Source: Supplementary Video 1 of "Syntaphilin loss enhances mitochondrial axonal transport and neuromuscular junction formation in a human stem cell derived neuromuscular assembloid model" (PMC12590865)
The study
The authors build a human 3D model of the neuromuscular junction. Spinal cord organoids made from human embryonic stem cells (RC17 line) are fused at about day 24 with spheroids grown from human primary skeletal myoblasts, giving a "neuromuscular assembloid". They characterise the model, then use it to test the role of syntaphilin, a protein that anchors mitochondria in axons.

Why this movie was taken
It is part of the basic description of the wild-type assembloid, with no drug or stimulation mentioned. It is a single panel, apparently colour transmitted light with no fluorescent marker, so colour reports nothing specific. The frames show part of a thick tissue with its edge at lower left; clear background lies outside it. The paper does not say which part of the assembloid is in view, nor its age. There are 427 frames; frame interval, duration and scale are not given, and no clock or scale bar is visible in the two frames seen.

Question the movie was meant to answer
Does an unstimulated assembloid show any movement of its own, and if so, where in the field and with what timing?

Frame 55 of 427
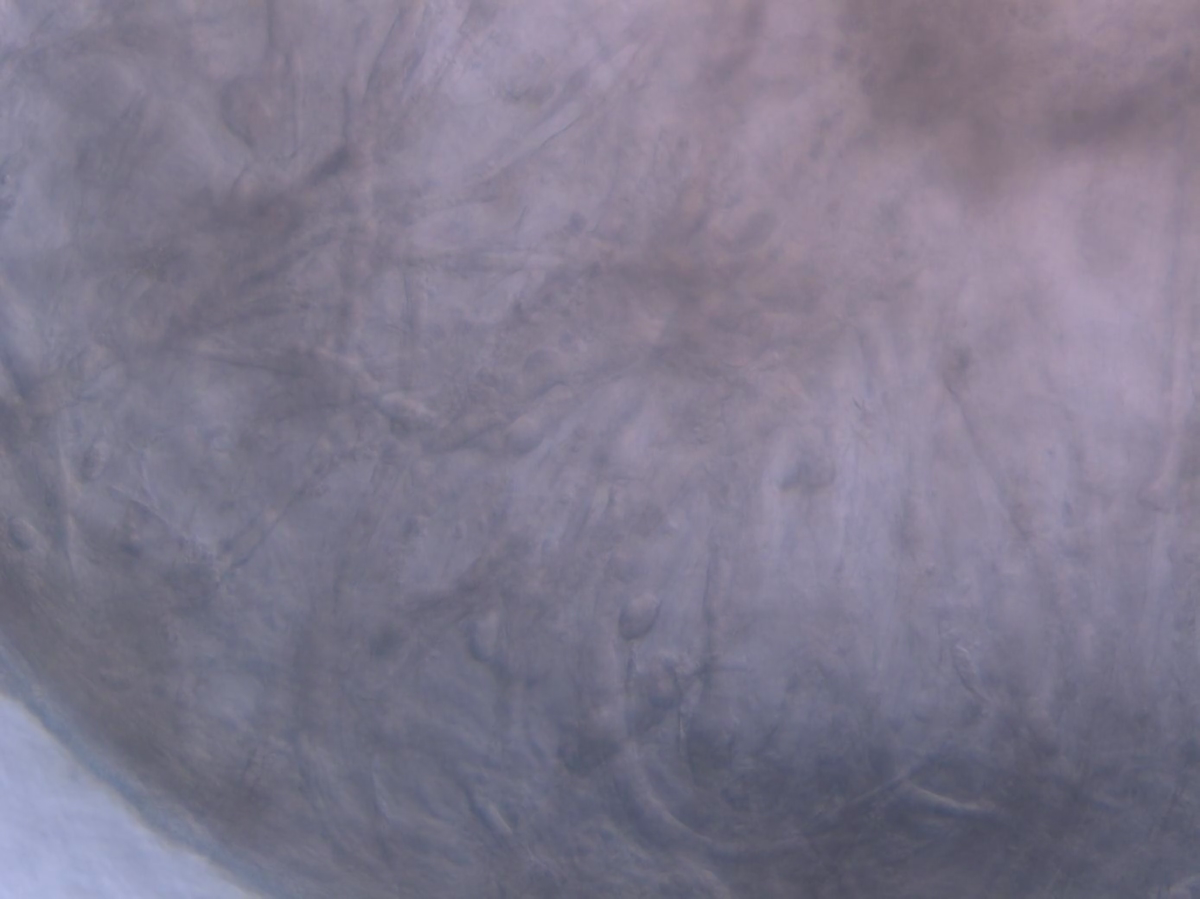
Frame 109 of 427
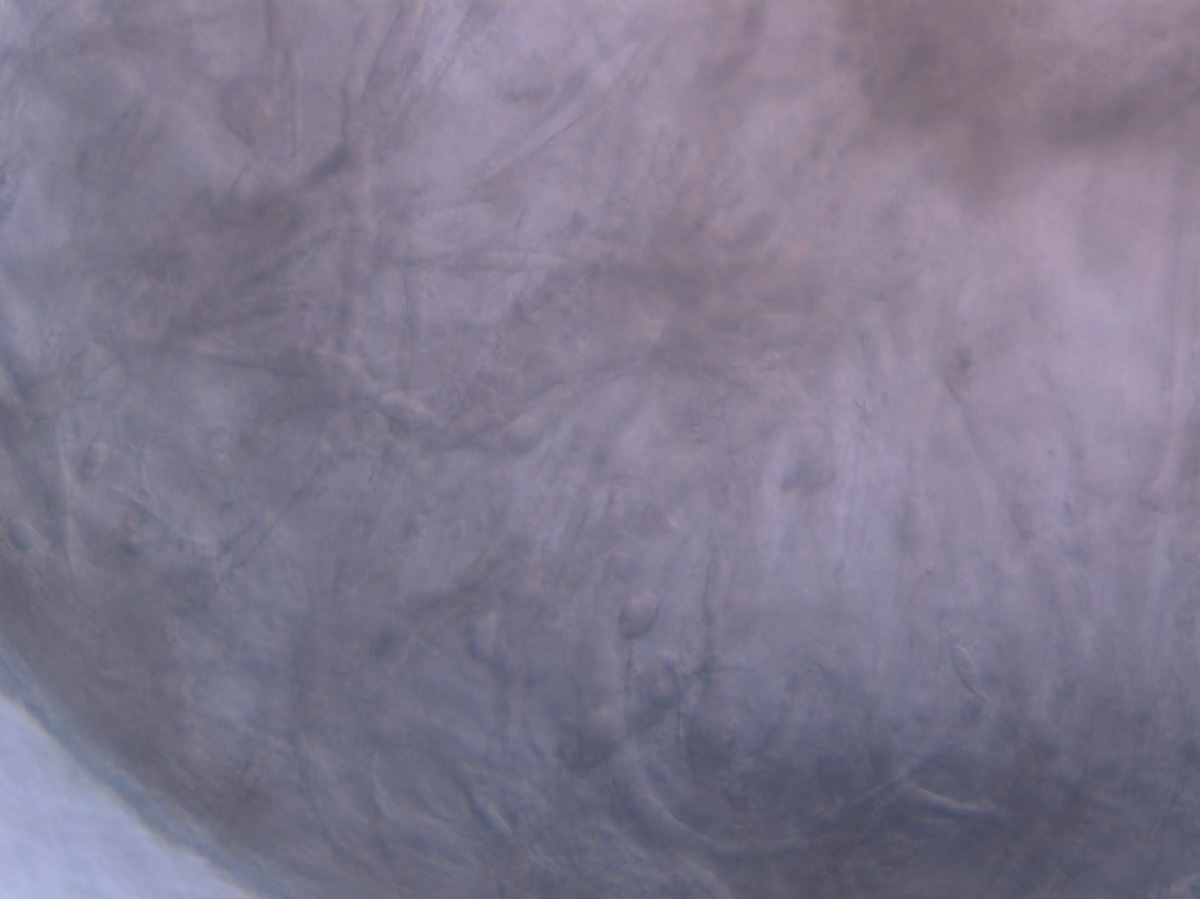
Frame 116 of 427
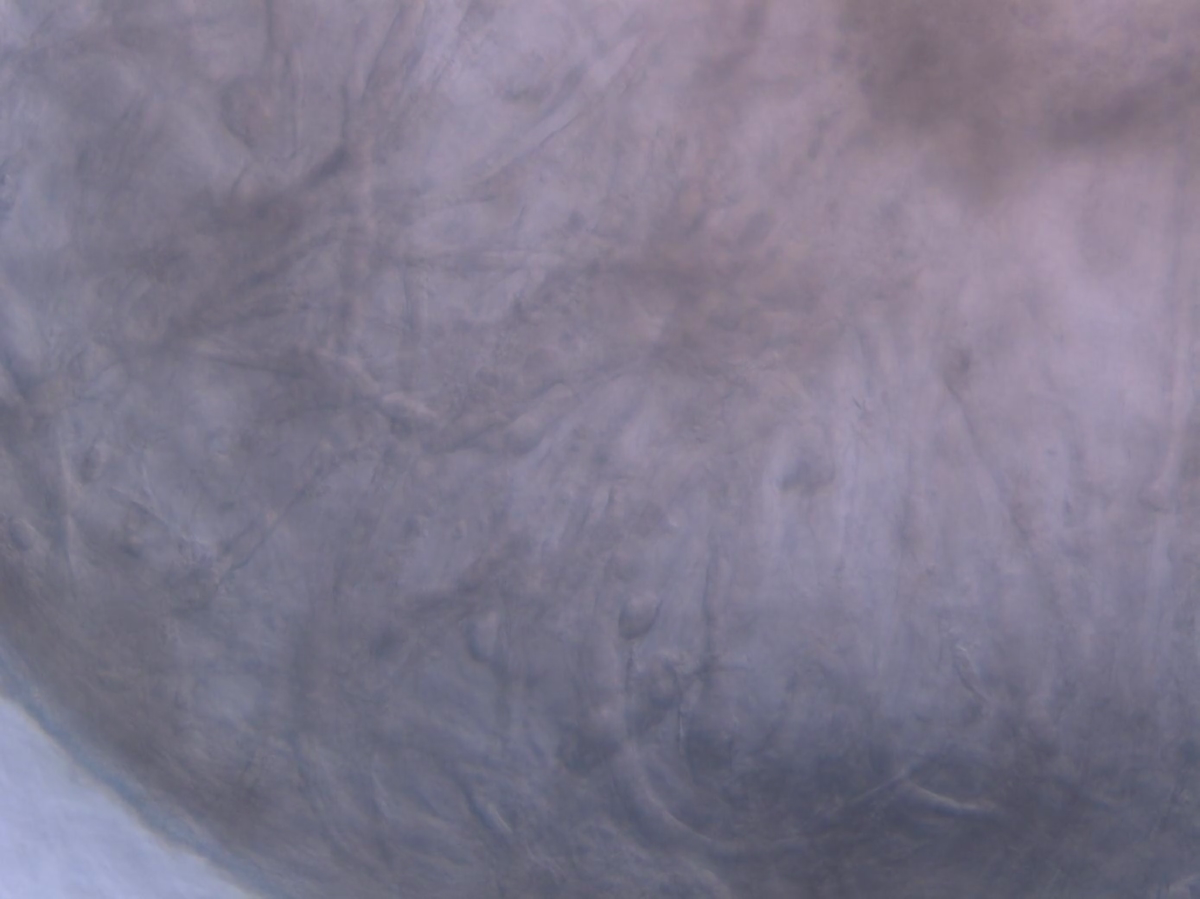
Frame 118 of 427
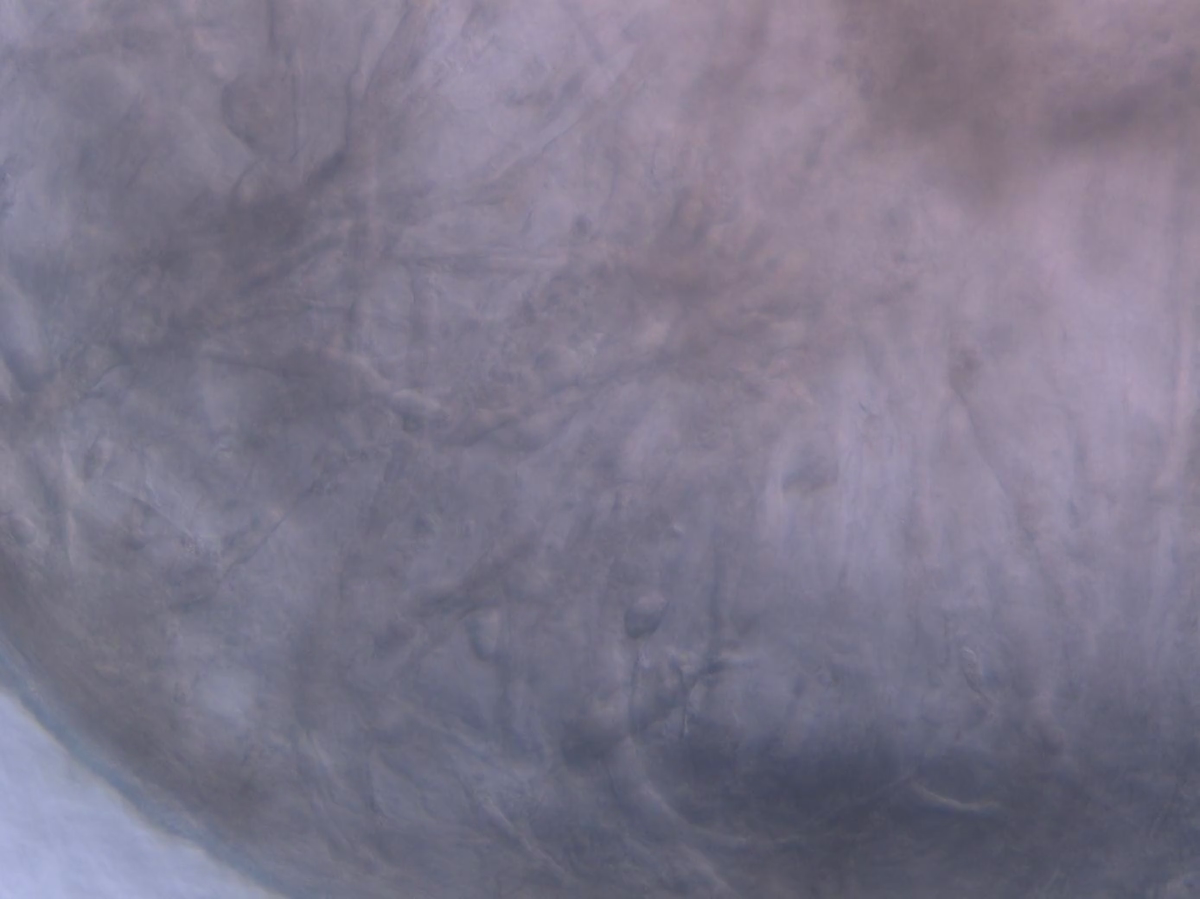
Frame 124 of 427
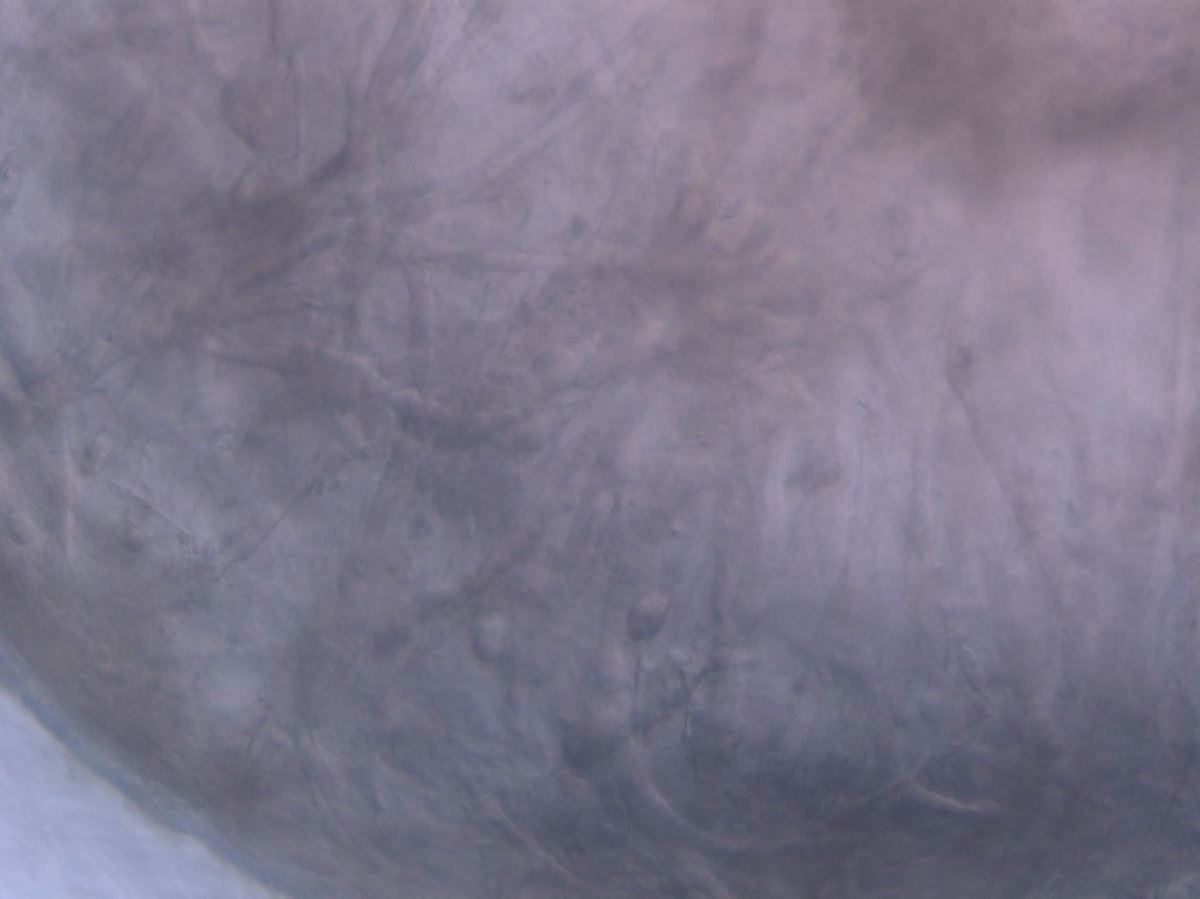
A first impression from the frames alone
The upright fibre may twitch with a preferred interval of about 11 to 15 frames, and later adds doublets or short clusters. The notes call local timing irregular, but the jump times they list for this one fibre look more ordered than that. The jumps at 31, 41, 47, 62, 73, 87, 99 and 112 are 10, 6, 15, 11, 14, 12 and 13 frames apart. Later, 193 to 206, 209 to 222 and 268 to 281 are each 13 apart. Before the second contraction, clusters (281/283/286, then 293/295-297/300) start about 12 frames apart. Pooling all regions would hide such a unit. Inference: one motor unit or one self-exciting myotube fires at a slow preferred rate and moves to doublets as excitability rises. Spinal motor neurons are known to fire rhythmically and in doublets, but unstable muscle membrane could do the same. The listed jumps may be incomplete, and a video compression cycle of about 12 to 15 frames could mimic the interval.

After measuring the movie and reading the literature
One muscle fibre twitches at near-regular intervals
In one film of unstimulated lab-grown human nerve-muscle tissue, twitches at one fibre came in 22 groups about 14 frames apart, more regular than chance, and all 21 movements counted at a second patch fell within two frames of a twitch; what drives this was not tested.

Cause is untested here: no drug, calcium or electrical record covers this field, and active contraction was not separated from passive pull. What follows is timing in one film.

The twitches are unmistakable. Tracking the fibre and its small cell gives 29 jerks of 2-7 pixels lasting one or two frames, over 0.05 pixel noise. The first reader's times are right but incomplete. Counting closely spaced twitches as one group gives 22 groups and 19 intervals, mean 14.1 frames, variation coefficient 0.24. Random trains treated alike give about 0.5 (P<0.001). The last stretch, unlisted by the reader, gives 20, 17, 15, 15. The 4-frame compression cycle does not set the timing.

Three results weaken this. Ungrouped intervals vary by 0.53, and the grouping rule was chosen with the data in view. Five twitches match the fibre's usual motion poorly; without them variation rises to 0.44, close to random. And two independent components of the fibre's motion are not regular alone.

The doublet claim is weaker still. Pairs exist (173/176, 206/209, 390/392) and clusters precede the second contraction, but none precedes the first, and one pair opens the second stretch. Rising excitability is not shown. Shortening of intervals after a contraction (rho -0.67, n=12) is exploratory.

A second patch about 400 pixels away gives the best clue. All 21 of its 21 detected movements fall within two frames of a fibre twitch (chance 0.39), and 20 of 22 fibre groups have a partner there. Three other patches match the fibre only at chance. The relative movement of the two sites varies 17-fold, and the fibre moves nearly alone at 31 and 41, so a simple tug does not fit. Against this, the patch was chosen after looking, its threshold is near its own fluctuations, and it overlaps the top patch slightly more than chance (P=0.043, uncorrected). Shared motor-neuron drive is my best guess, 55%, leaning on the authors' curare and muscle-alone results; linked fibres or a self-exciting fibre remain open.

No other film of five repeats the interval, though none is matched. The paper reports contraction but, in the passages, Fig. 1 and supplement I opened, not timing. The nearest work opened, PMC7599749, has nerve-driven synchronous contraction. What is new is interval structure at one fibre site and its sharing with one other patch, in one film. Next: calcium imaging of both sites at known frame rate, then curare.

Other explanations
1) Mechanically linked fibres or a deep muscle sheet seen at two places, about 30%. FOR: continuous tissue, broad variable motion maps, weak fibre events (222, 254, 420) that may be pulls from the second patch. AGAINST: movement ratio varies 17-fold; either site can lead by a frame. The rhythm would be real but not owned by the upright fibre alone.

2) Self-exciting myotube, about 15%. FOR: fibrillating fibres can be very regular (established knowledge); not excluded by any drug test here. AGAINST: timing shared with a distant patch; no fibre twitch for 32-40 frames after 2 of 2 whole-field contractions; curare and muscle-alone results reported by the authors.

3) Compression or camera artefact, <1%. AGAINST: 2-7 px local movement over 0.05 px noise, no lock to the 4-frame cycle, other regions not moving.

4) Chance regularity, unlikely for the grouped train (P<0.001) but the P is optimistic because the grouping was chosen after seeing the data, and it was not re-run on the reduced event set.

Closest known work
Nearest opened: PMC7599749 (passages): human myotubes with rat spinal explants contract spontaneously at about 1.2 Hz, become synchronous by day 7 and stop with alpha-bungarotoxin; arrhythmic contraction in poorer cultures. Same: nerve-driven, shared, apparently regular contraction. Left as new: interval statistics and doublets for one fibre site, and two sites sharing timing while others do not, in a fused human assembloid, from one film.
PMC8346474 (passages opened): sensorimotor organoids; contraction sites and rates by frame subtraction; curare and botulinum block. Rates, not timing structure.
PMC10730704 (passages opened): synchronous contraction instructed by motor neurons, curare block. No interval structure seen in those passages.
Not opened, search openings only: PMC1855078, PMC3625830 (rhythmic embryonic spinal activity); PMC4273590 (fibrillation).

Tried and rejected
Compression cycle as source: 4-frame cycle exists, events do not lock to it. Regularity everywhere: top patch merged CV 0.43 (P=0.17), rim 1.19. Steady acceleration before contraction: no pooled order trend. Doublets building up: contradicted by 173/176. First ICA event threshold was mis-scaled and found nothing; repeated correctly in a check. ICA split the fibre into components 3 and 4, neither regular alone (CV 0.79, 0.78). Post-contraction silence: only two contractions, not tested statistically.

